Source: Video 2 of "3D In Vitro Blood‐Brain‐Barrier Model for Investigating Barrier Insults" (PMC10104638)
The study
The authors build a human blood-brain-barrier chip. Endothelial cells (hCMEC/D3 line) line a microchannel under a porous membrane; human pericytes and astrocytes in hydrogel sit on the other side. Transparent electrodes allow live imaging alongside electrical measurement of barrier tightness. They test how the barrier responds to insults.

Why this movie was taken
It follows the endothelial layer under oxygen-glucose deprivation (OGD), a model of ischemia. After 4 days of endothelial culture and 1 h of staining, the medium was changed to glucose-free DMEM and the chamber flushed with 95% N2, 5% CO2 at 37 °C. Blue: nuclei (Hoechst). Red: F-actin (SiR-actin). A green hypoxia dye is part of the general protocol but is not listed for this movie. Single panel, spinning-disk confocal, 40× water objective. The printed clock runs from 00:00:00 to 03:00:00 (h:min:s); 35 frames, so about 5 min apart if evenly spaced (the methods give 2 min imaging intervals). Scale bar 50 µm.

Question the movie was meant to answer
Do F-actin and the shape or arrangement of the endothelial cells change during 3 h of OGD, and if so, how and when?

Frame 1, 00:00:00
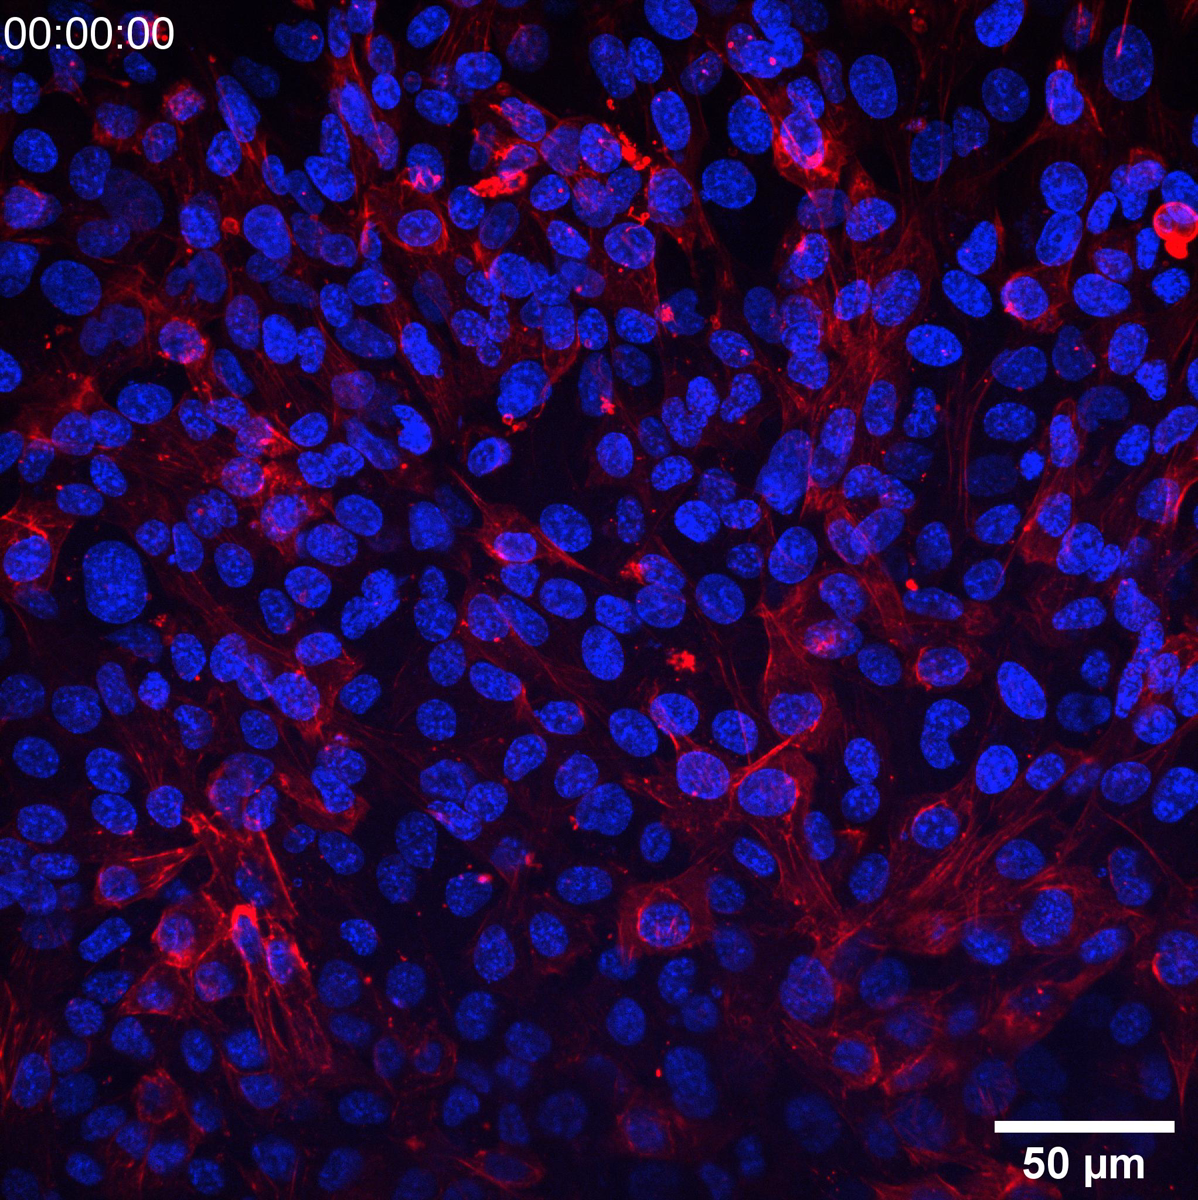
These hCMEC/D3 endothelial cells stand in for the brain capillary wall, where neighbours seal their borders with tight and adherens junctions. Cortical actin anchors those junctions, while contractile stress fibres can pull on them, so the balance between the two helps set how leaky the barrier is. Removing oxygen and glucose cuts off both respiration and glycolytic fuel, and brain endothelium leans heavily on glycolysis. Falling ATP could impair actin turnover and ion pumping; in other endothelial models, ischemia-like stress also drives Rho-kinase contraction, stress fibres and gaps.

At the start the layer is crowded and mostly intact: nuclei are closely packed, overlapping in places as if cells pile up, and mostly oval with speckled chromatin rather than shrunken and condensed. Nuclear size varies, and one very large nucleus is probably polyploid. F-actin is patchy. Some cells carry long parallel stress fibres, many are barely labelled, and no continuous junctional actin belt is evident. Dim areas therefore need not be gaps. SiR-actin is a known efflux-pump substrate, so uneven or incomplete loading after 1 h could contribute, and later brightening may not mean new filaments. A few actin-rich clumps and a rounded, intensely labelled cell suggest some cells were already damaged or detaching.

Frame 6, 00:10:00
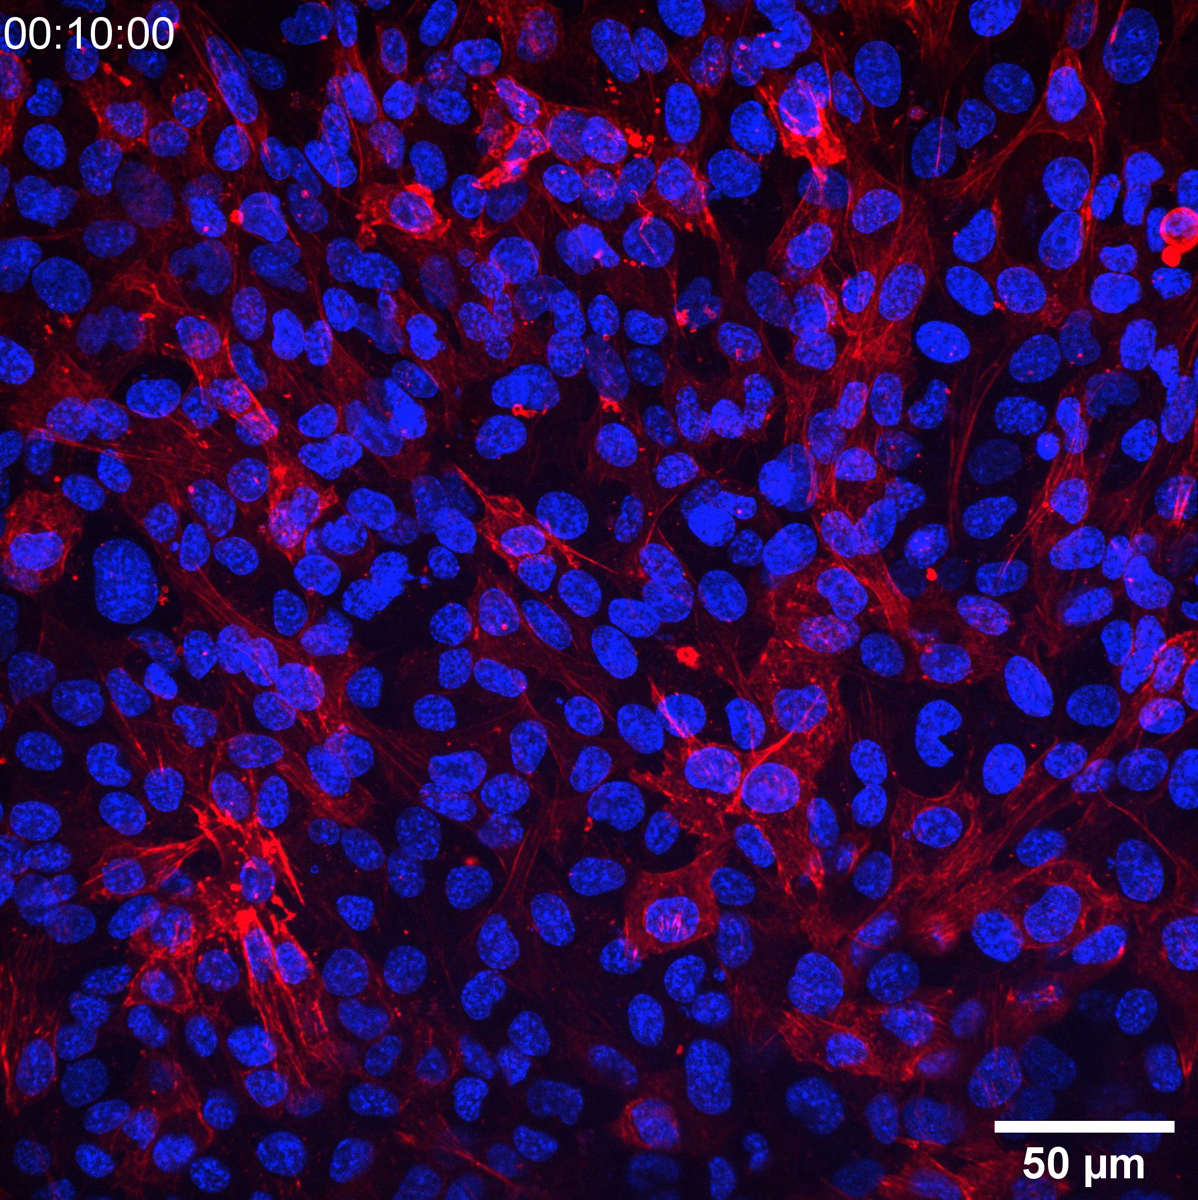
The endothelial layer holds together ten minutes in, while a few cells contract. Most nuclei keep the same neighbours and stay oval and speckled, without widespread condensation or detachment. F-actin labelling strengthens modestly; better focus and continued SiR-actin uptake probably contribute.

Local changes are more convincing. One upper cell, rich in actin from the start, pushes out smooth, round blebs at 6–8 min as actin gathers beside its nucleus. Another upper cell stays spread between concave edges until 6 min, then draws in to a ragged, actin-rich rim by 10 min. At lower left, a cell loses the actin sheet beside its nucleus between about 8 and 10 min. It leaves beaded strands, like retraction fibres, and a small actin-poor opening, while nearby nuclei stay in focus. Cortical contraction would explain all three, but handling, the medium change or dye stress could also provoke it, and fuel loss is probably still partial.

At lower right, one cell is in mitosis: its chromatin is a jagged condensed mass at 2 min and by 8 min a plate inside a round actin cortex. It probably began dividing before fuel ran low.

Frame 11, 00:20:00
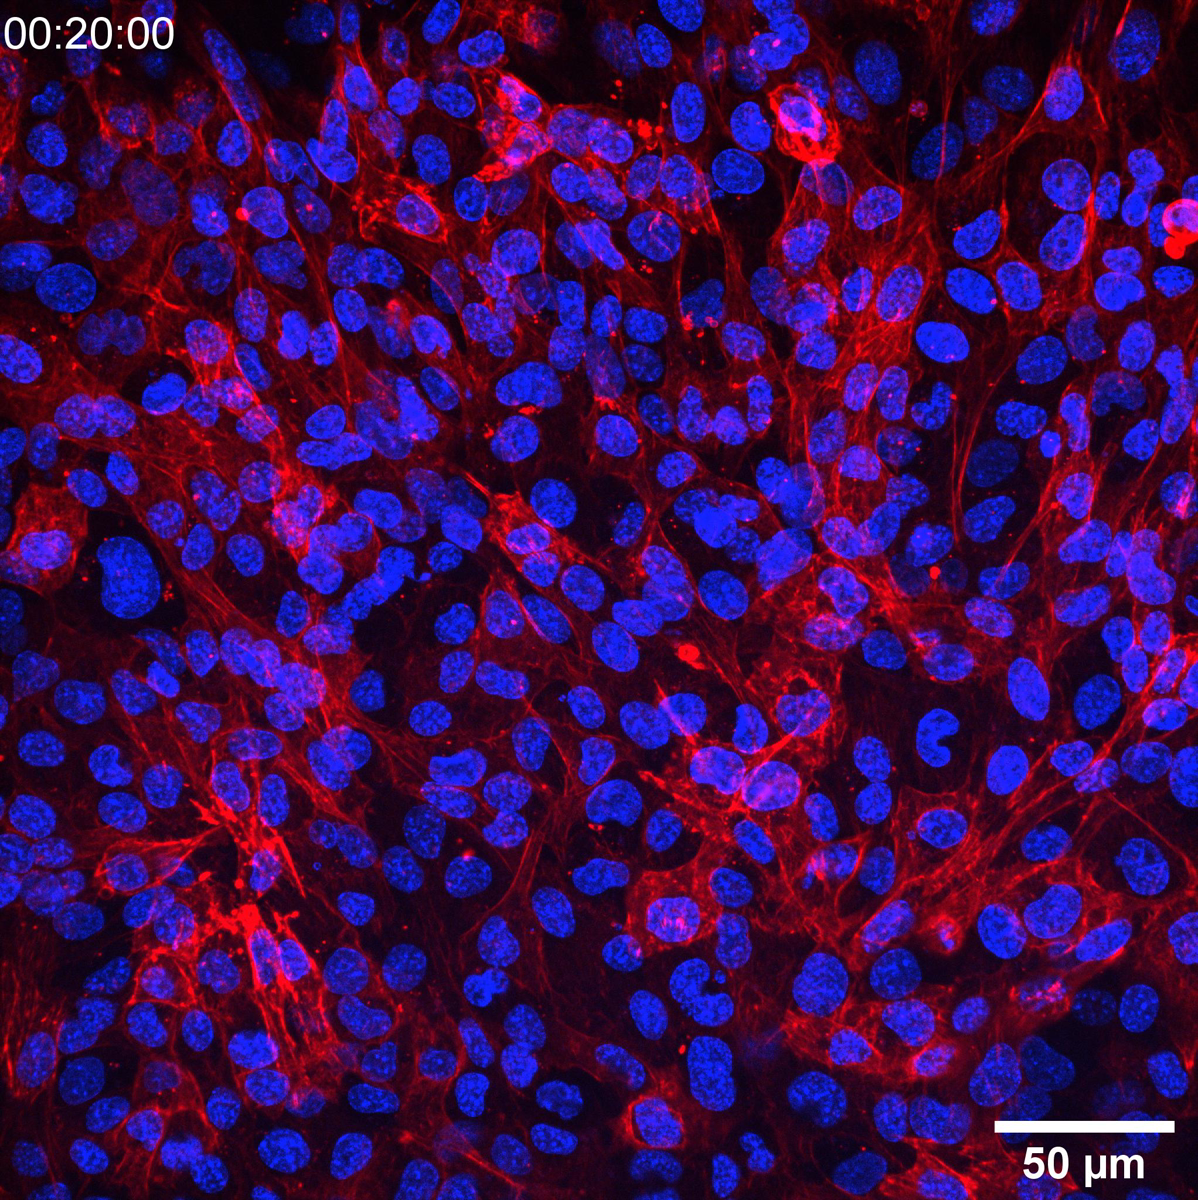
The endothelial layer still holds together at twenty minutes, and contraction remains a matter of single cells. The upper cell that had blebbed stops blebbing and draws into a compact, actin-rich shell around its nucleus. This progressive change fits cortical actomyosin contraction and rounding; Rho-kinase signalling could drive it, but the movie does not report that, and the cell may have been stressed before OGD. The second upper cell stays drawn in and ragged to about 16 min, then regains a smoother, more extended outline by 18–20 min, so contraction is already reversing there. At lower left the actin-poor opening persists beside its beaded strands, with its neighbours in place.

Stress fibres and cell edges look about a third brighter from 18 min. The gain arrives in one two-minute step across the whole layer, from the darkest to the brightest areas, then stops. Nuclei barely change, except where lower cells return to focus. That looks like a change of imaging or display brightness rather than actin assembly or dye uptake.

The mitotic cell at lower right still holds its chromosomes in one plate. Most other nuclei stay speckled beside the same neighbours, so there is no sign of widespread injury or collective retraction.

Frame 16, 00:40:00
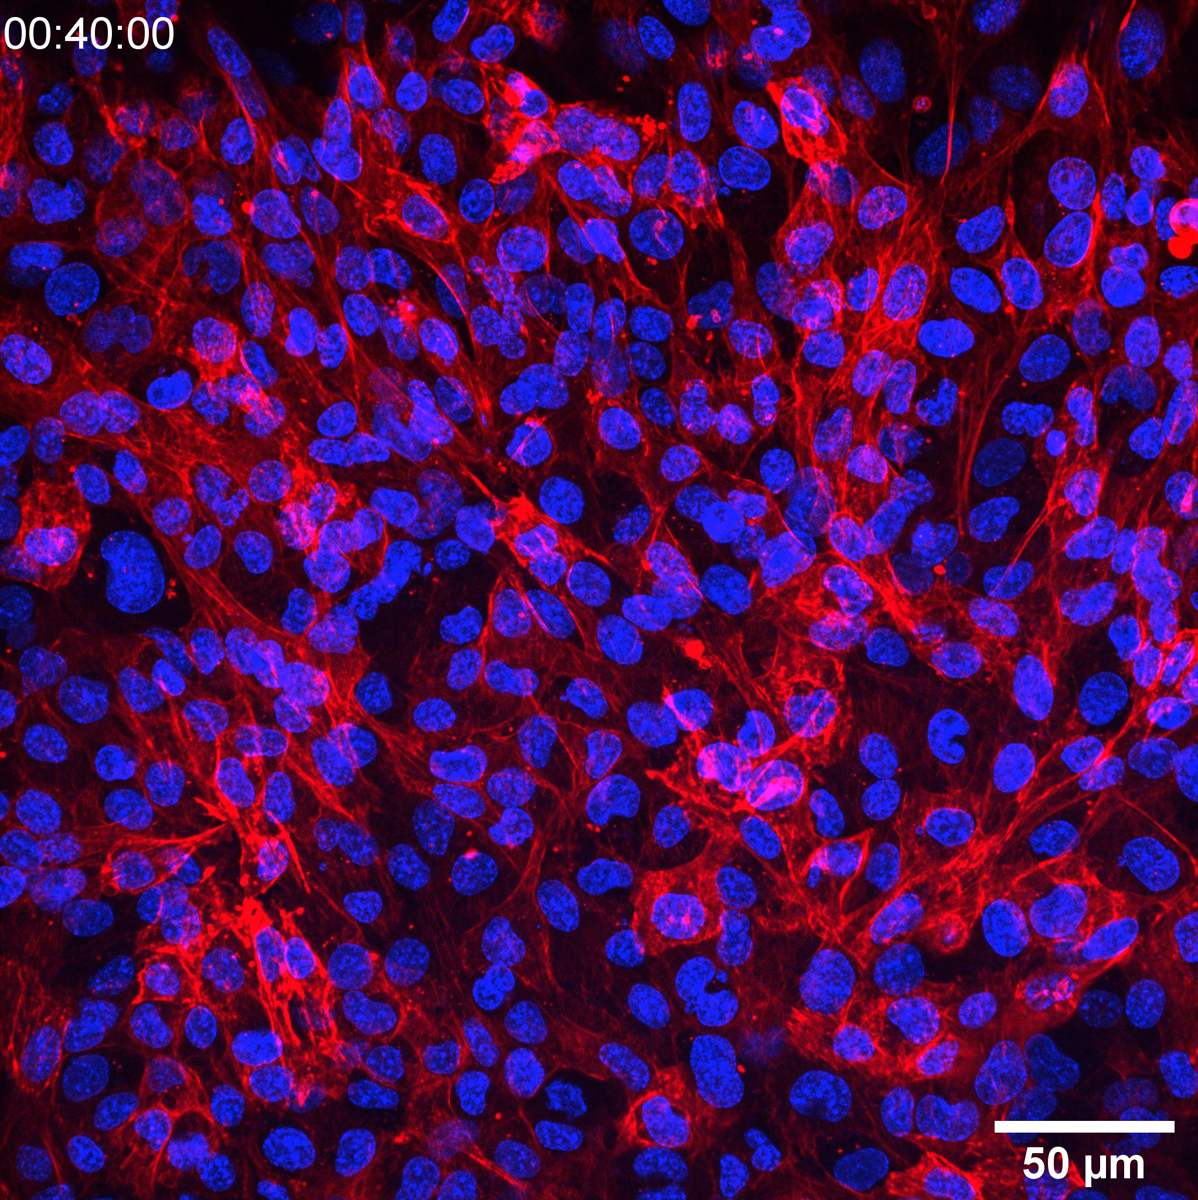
The endothelial layer keeps its architecture through forty minutes, while F-actin labelling strengthens along existing stress fibres and around some nuclei. The gain comes mostly after 28 min. Nuclear signal changes far less this time, so focus alone is a weaker explanation. Real filament assembly or bundling, perhaps from rising contractility, would fit, but so would continued SiR-actin uptake, especially if falling ATP slows efflux pumps.

Local reorganisation is stronger evidence. A cell near the centre gathers actin beside its nucleus into a dense, ragged patch, probably contracting. The upper cell that had rounded does not go on to detach: its tight ring loosens, its nucleus becomes clearer and actin shifts to one side. Its earlier contraction was therefore not a one-way step toward loss.

Most nuclei stay speckled and beside the same neighbours, and no gap clearly widens. Any early response is still cell by cell rather than collective retraction.

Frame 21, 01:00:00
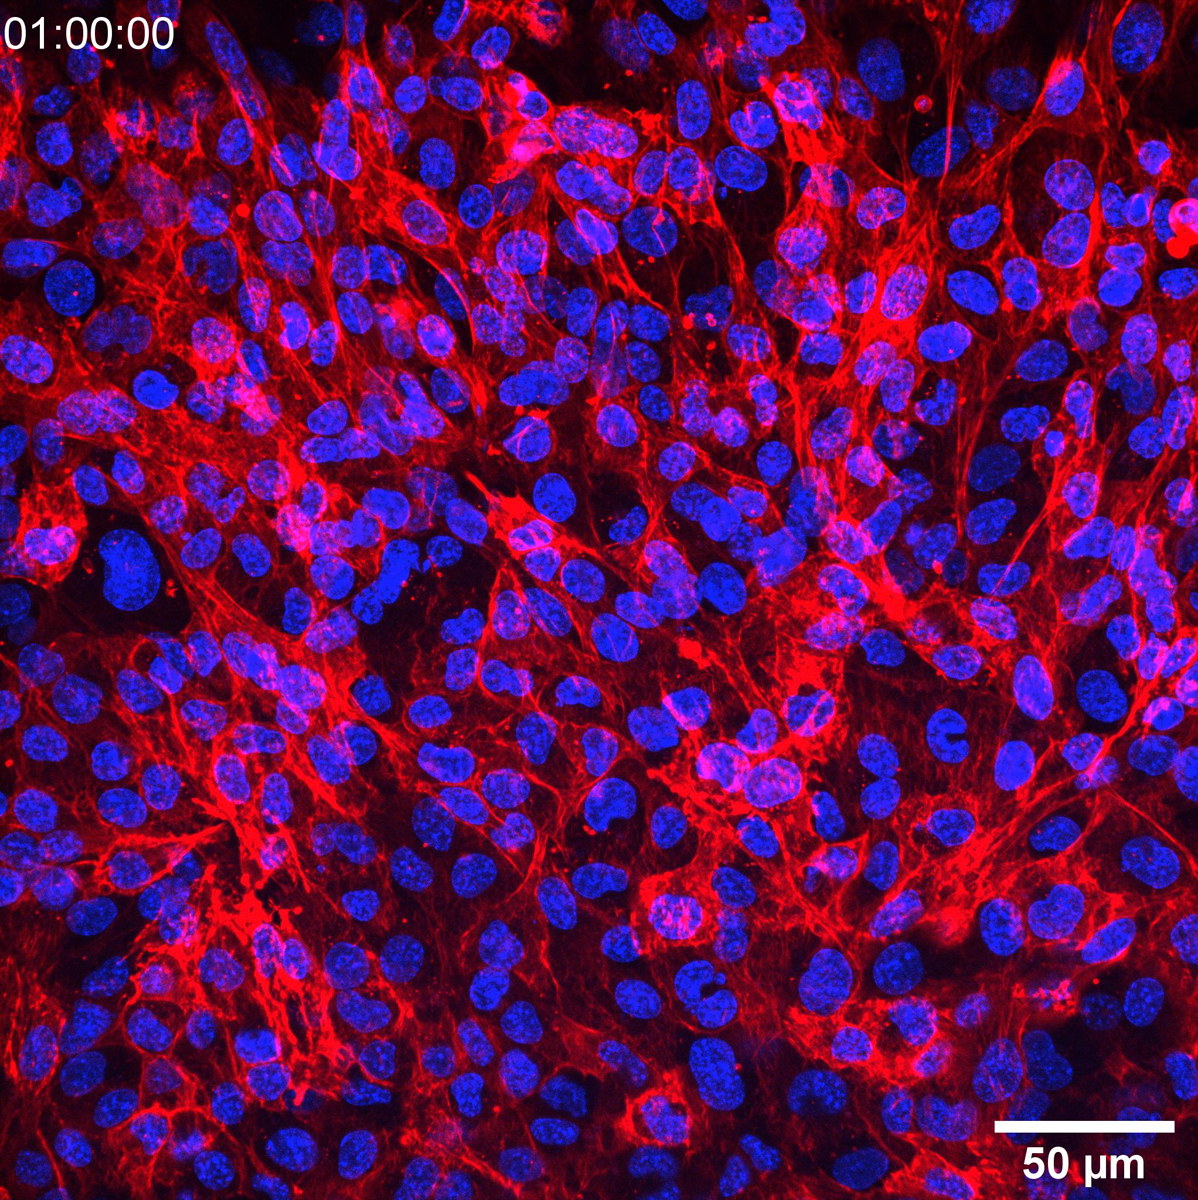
The endothelial layer now shows much stronger F-actin labelling, but it does not pull apart. Labelling changes little, even dipping in places, until 48 min, then rises by 52 min and again by 60 min, without a matching rise in nuclear signal. Existing stress fibres and perinuclear networks gain most, and faint parallel fibres emerge in dim cells, while the overall pattern persists. Fibre assembly or bundling under rising contractility would fit, but so would continued SiR-actin uptake, since so many cells brighten in place.

Local changes remain more informative. Right of centre, a lacy actin mesh beside a nucleus fills into a dense patch, probably by actin recruitment or local contraction. The upper cell keeps its actin displaced to one side and still does not detach.

Most nuclei remain speckled, uncondensed and beside the same neighbours, and no gap clearly widens. If tension is rising, adhesions are still holding it; whether the junctions have become leakier cannot be read from actin alone.

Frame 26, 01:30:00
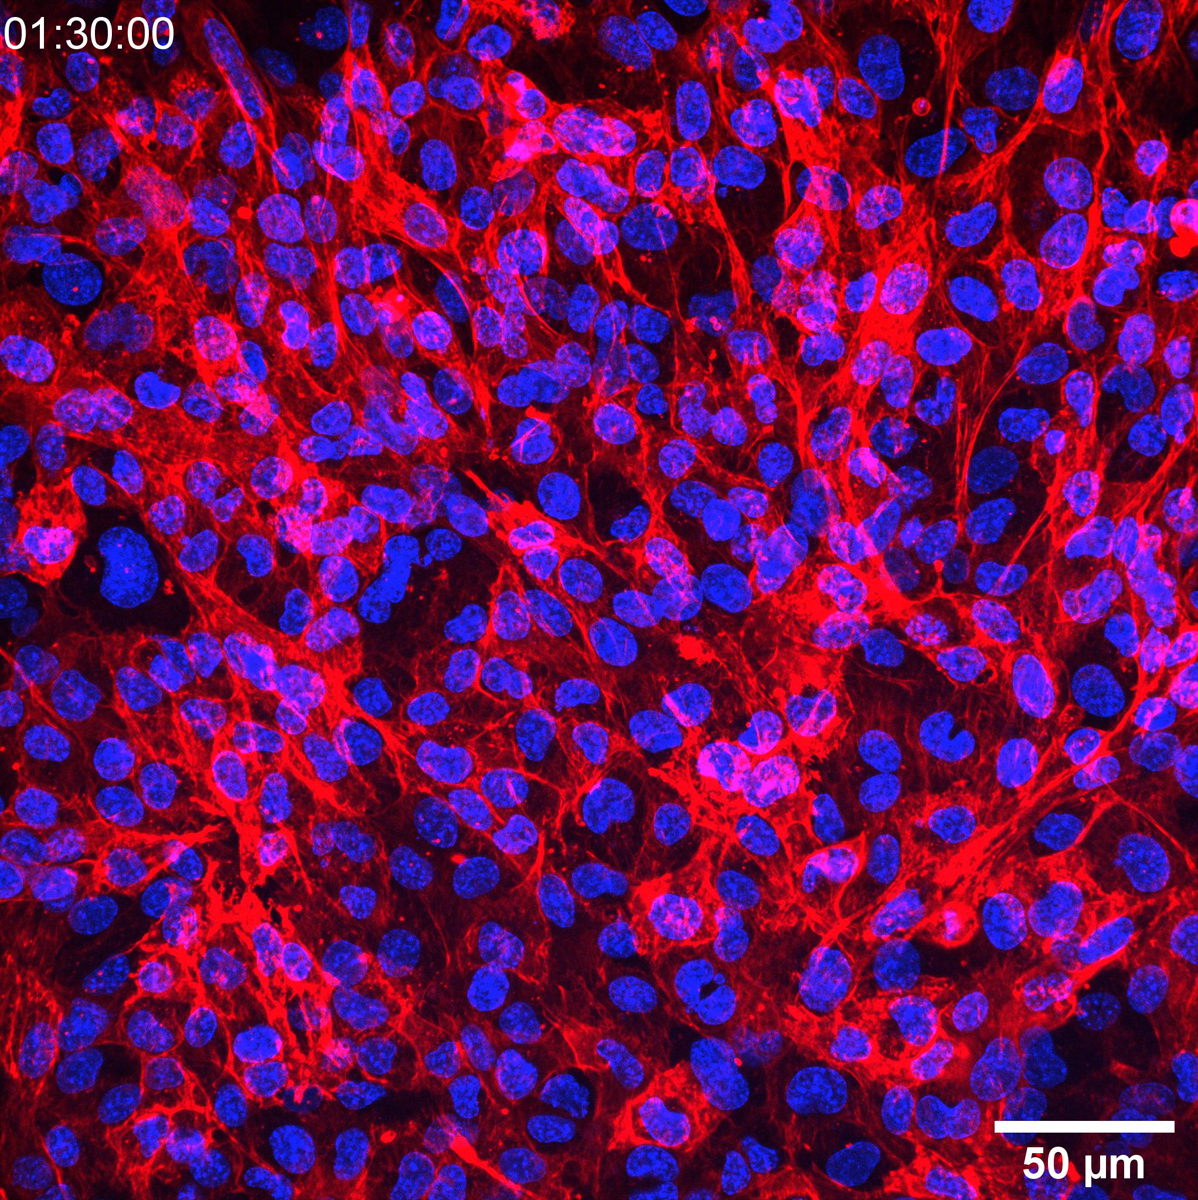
A cell near the lower edge abruptly retracts during this half hour, while the rest of the endothelial layer holds together. At 64 min it is a thin sheet crossed by fine actin fibres. At 68 min its free margin has curled into a thick actin loop; at 72 min the actin has collapsed into a dense clump over its nucleus, which becomes a tapered bundle by 80 min and persists. As the sheet withdraws, the dark strip beside it spreads into the space it occupied, and actin signal there falls by about half relative to the layer. Nearby nuclei stay sharp, so a focus change is unlikely. Such speed fits loss of adhesion under actomyosin tension. Whether the strip is bare membrane or covered by a poorly labelled cell cannot be told.

At lower right, the mitotic cell comes back into focus at 90 min: its round actin cortex still encloses one unsplit chromosome plate, about 80 min after the plate was first clear. In the study's separate 1 h OGD recording, one cell goes from an aligned plate to separation in roughly 30 min, so this division is slow.

Elsewhere, cables and perinuclear actin strengthen modestly. Most nuclei remain speckled beside the same neighbours. Sustained tension borne by intact adhesions would fit, as would continued SiR-actin accumulation; widespread energetic collapse is not evident.

